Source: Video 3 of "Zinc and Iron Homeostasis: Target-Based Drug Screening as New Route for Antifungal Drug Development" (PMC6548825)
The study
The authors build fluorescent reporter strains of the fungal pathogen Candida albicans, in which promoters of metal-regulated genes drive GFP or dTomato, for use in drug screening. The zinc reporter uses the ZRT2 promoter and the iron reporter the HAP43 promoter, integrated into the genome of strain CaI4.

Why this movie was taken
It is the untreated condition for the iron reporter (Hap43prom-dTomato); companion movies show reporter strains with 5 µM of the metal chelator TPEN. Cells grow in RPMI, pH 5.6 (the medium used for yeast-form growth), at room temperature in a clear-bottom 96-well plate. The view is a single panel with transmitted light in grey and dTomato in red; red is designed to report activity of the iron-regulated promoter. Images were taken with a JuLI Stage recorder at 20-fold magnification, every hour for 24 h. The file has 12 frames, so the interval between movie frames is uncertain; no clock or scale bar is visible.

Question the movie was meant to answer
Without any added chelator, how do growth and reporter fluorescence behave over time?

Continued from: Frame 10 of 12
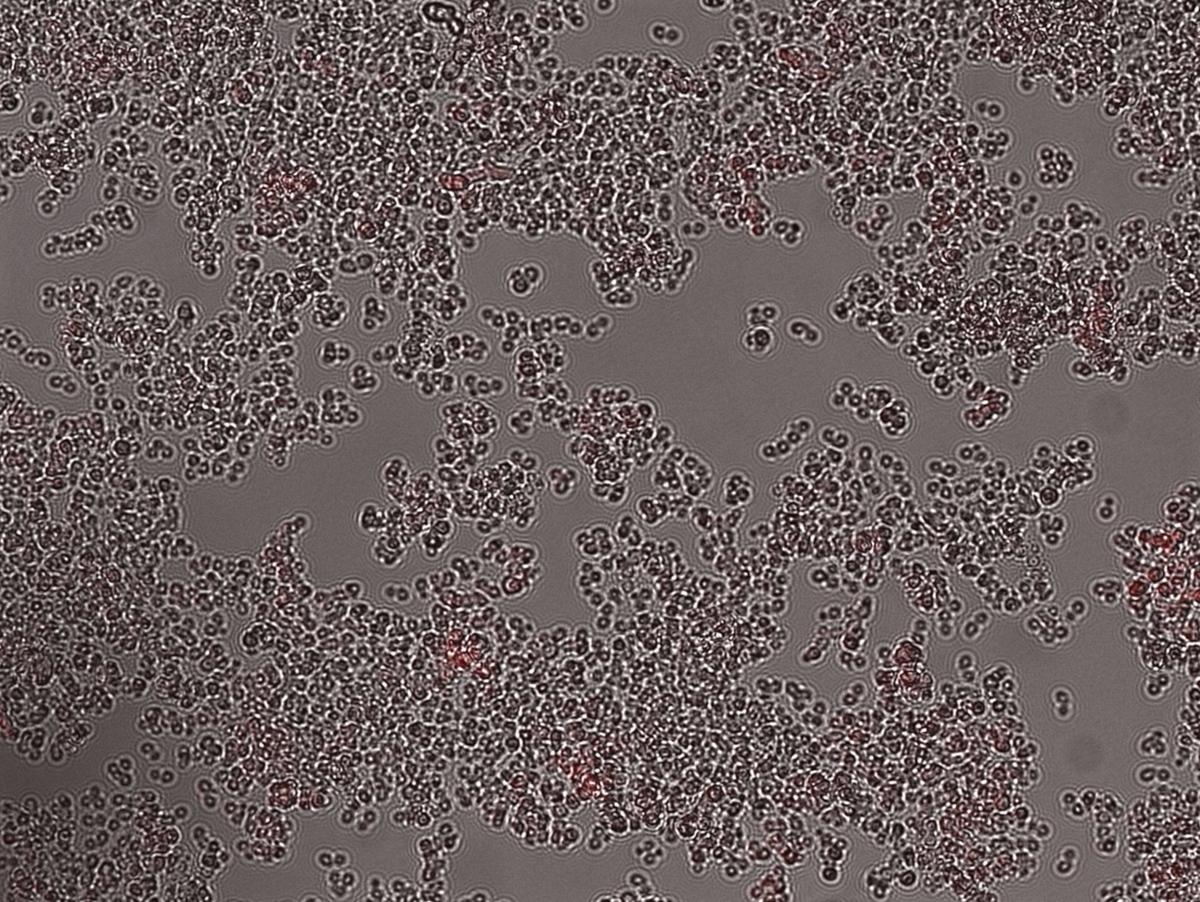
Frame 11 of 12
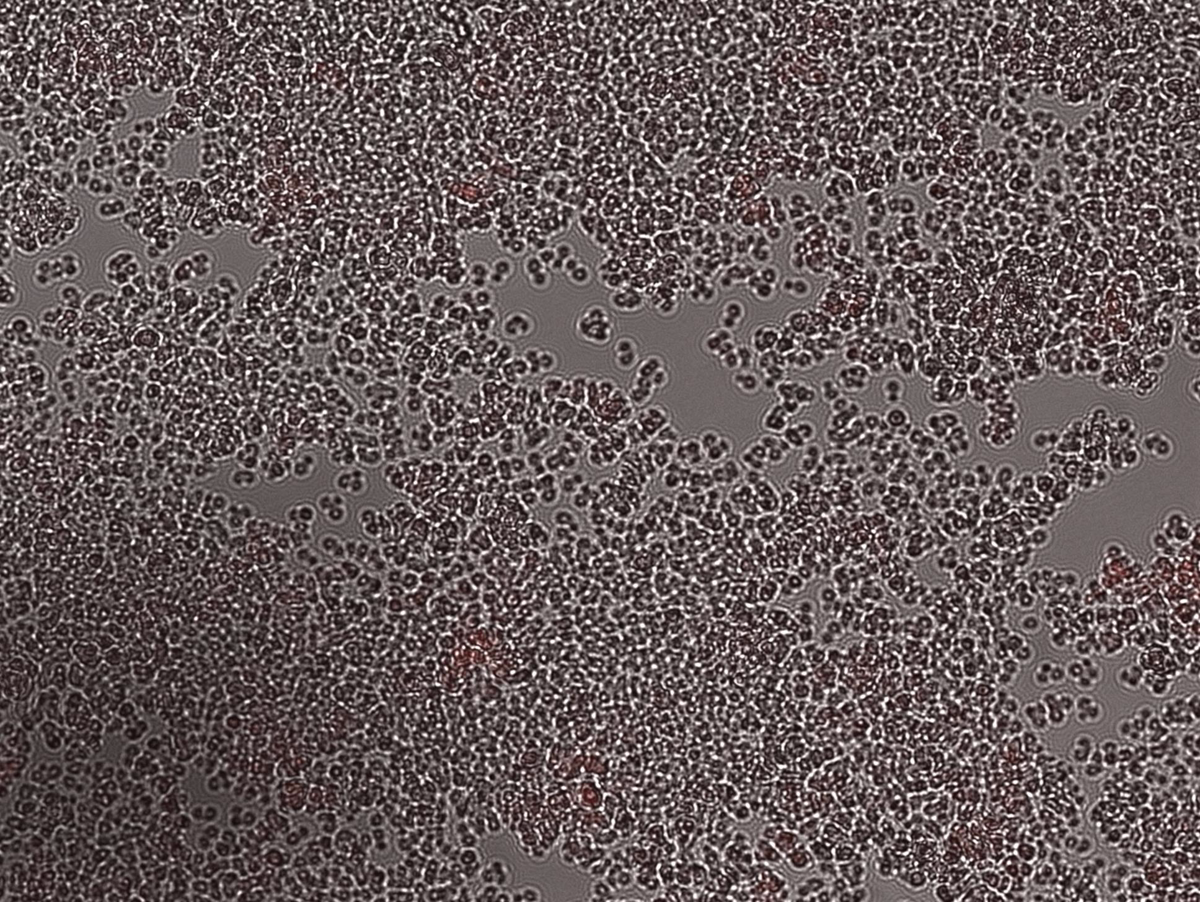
The yeast have nearly closed the layer, with sheets now meeting across most of the field and leaving only small lagoons and a larger gap toward the right. Small groups still lie within these gaps, and buds line the margins, so growth shows no obvious arrest. As before, spreading and settling probably contribute, and overlapping cells now make division hard to count.

*HAP43* output still shows no population-wide rise at the highest density so far; the average cell is slightly dimmer again. Newly filled areas hold mostly dark cells, including the densely packed lower left, where dimmer transmitted light should not be mistaken for a change in reporter. The central-lower bright cluster keeps its place as the sheet closes around it, so its cells are now held by neighbours more than displaced. Its total label is nearly unchanged while its brightest cells fade, the pattern expected when a stable reporter is shared among daughters with little replacement. The right-edge cluster has dimmed and its labelled area has shrunk as cells there rearrange, some perhaps out of view. These cells probably still meet their iron needs from stores and trace iron.

Filamentous growth has not spread; round budding cells make up nearly all of the layer.

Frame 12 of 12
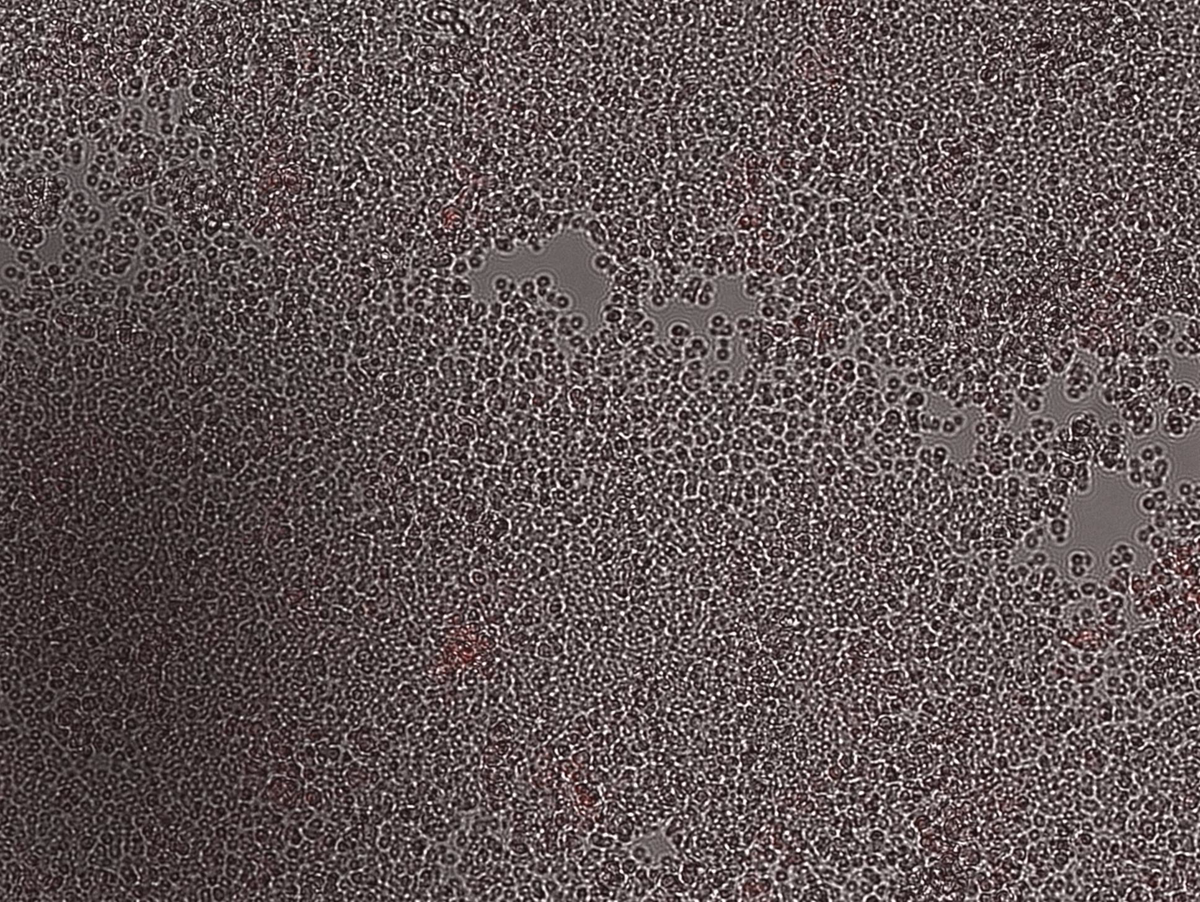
The yeast have packed into an almost complete layer, and growth without chelator has still not brought on shared iron starvation. On the left, the open spaces have filled and several heaps have loosened into an even, closely packed sheet, so sideways rearrangement and perhaps settling contribute alongside budding. The central gap has shrunk but also opened in places that held cells, showing that parts of the layer still slide.

*HAP43* output stays low and patchy. The central-lower cluster and a few others keep dTomato in place, while several labelled patches are fainter, consistent with dilution or unstacking. Shading on the left has deepened and could hide weak signal there, but in the well-lit right half the average cell is no brighter, and slightly dimmer, than before.

Iron stores plus trace iron in the medium probably suffice for most cells, since even this density brings no new reporter that can be seen. No filaments have spread, and crowding makes any slowing of division impossible to judge.

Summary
*Candida albicans* keeps *HAP43* low when iron is plentiful and, from other work, activates it through Sef1 when iron runs short (PMC5717023). Here that promoter drives dTomato, probably a long-lived protein, so signal reflects past expression, dilution by division and current output together. If the 12 frames span 24 h evenly, each interval is about 2 h, but this is unconfirmed.

At frame 1, sparse budding yeast were mostly dark, with a few weakly labelled cells. Many more cells, including two of the brightest clusters, settled by frame 2. Up to frame 4 (about 6–7 h), tracked groups gained dTomato while budding, so the promoter was making new reporter; average signal per cell peaked there. From frames 5–8 (about 9–15 h), clusters branched, spread and merged; the field's total label levelled off near frame 6 while the average cell dimmed, as expected if daughters shared reporter faster than it was replaced. By frames 9–10, clumps had joined into sheets, and by frame 12 a nearly complete layer had formed through budding, rearrangement and probably settling. Only scattered labelled patches remained. Budding yeast dominated throughout.

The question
Without chelator, the cells grow from scattered singles and pairs to a near-complete layer (frames 1, 5, 8, 10, 12). Reporter signal rises modestly and unevenly to frame 4, then the average cell fades back close to its starting level by frame 12, with no population-wide induction even at the highest density. In the companion movie with 5 µM TPEN, average signal starts at a similar level and rises about as much over its first four frames, but then keeps climbing: at a similar coverage of about 70%, its cells stand roughly eight times further above background than these (frame 14 there, frame 9 here). So growth in RPMI alone gives a brief, weak response, and chelation a sustained one. This assumes matched exposure and display scaling, which the files do not state. The companion has 16 frames, so equal frame numbers need not mean equal times. Stacking, focus and late shading still alter brightness, and promoter activity itself is not measured. TPEN also binds zinc, so the companion does not isolate iron.

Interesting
1. A bright patch in the lower centre stays in place from frame 5 to frame 12 with nearly constant total label, while its brightest cells fade and neighbours remain dark. This fits a stable dTomato pool shared among descendants with little replacement and little bleaching; an inherited promoter state is not needed, though autofluorescent dying cells are not excluded. Conservation of the total is fairly certain; its cause is a guess. Tracking cells with a constitutive second reporter and a viability dye, then regrowing sorted bright and dark cells, would test this.

2. The early rise appears with and without TPEN, and only the treated cells continue. Cells may respond briefly to transfer from preculture into RPMI, then adapt by restoring their iron supply. My confidence is moderate, because settling and reporter maturation contribute. A destabilised reporter, *HAP43* mRNA measurements and added iron would separate these.

3. A few elongated cells are present from frame 1. One dark branched group puts out a short projection at frame 5 that lengthens through frames 6–7 and appears longer still at frame 8; a labelled elongated cell lengthens over frames 6–7. This is rare pseudohyphal or hyphal-like growth, and because both dark and labelled cells do it, a link to iron is speculative. Wall and septum staining, with an *HWP1* or *ECE1* reporter alongside dTomato, would test both.

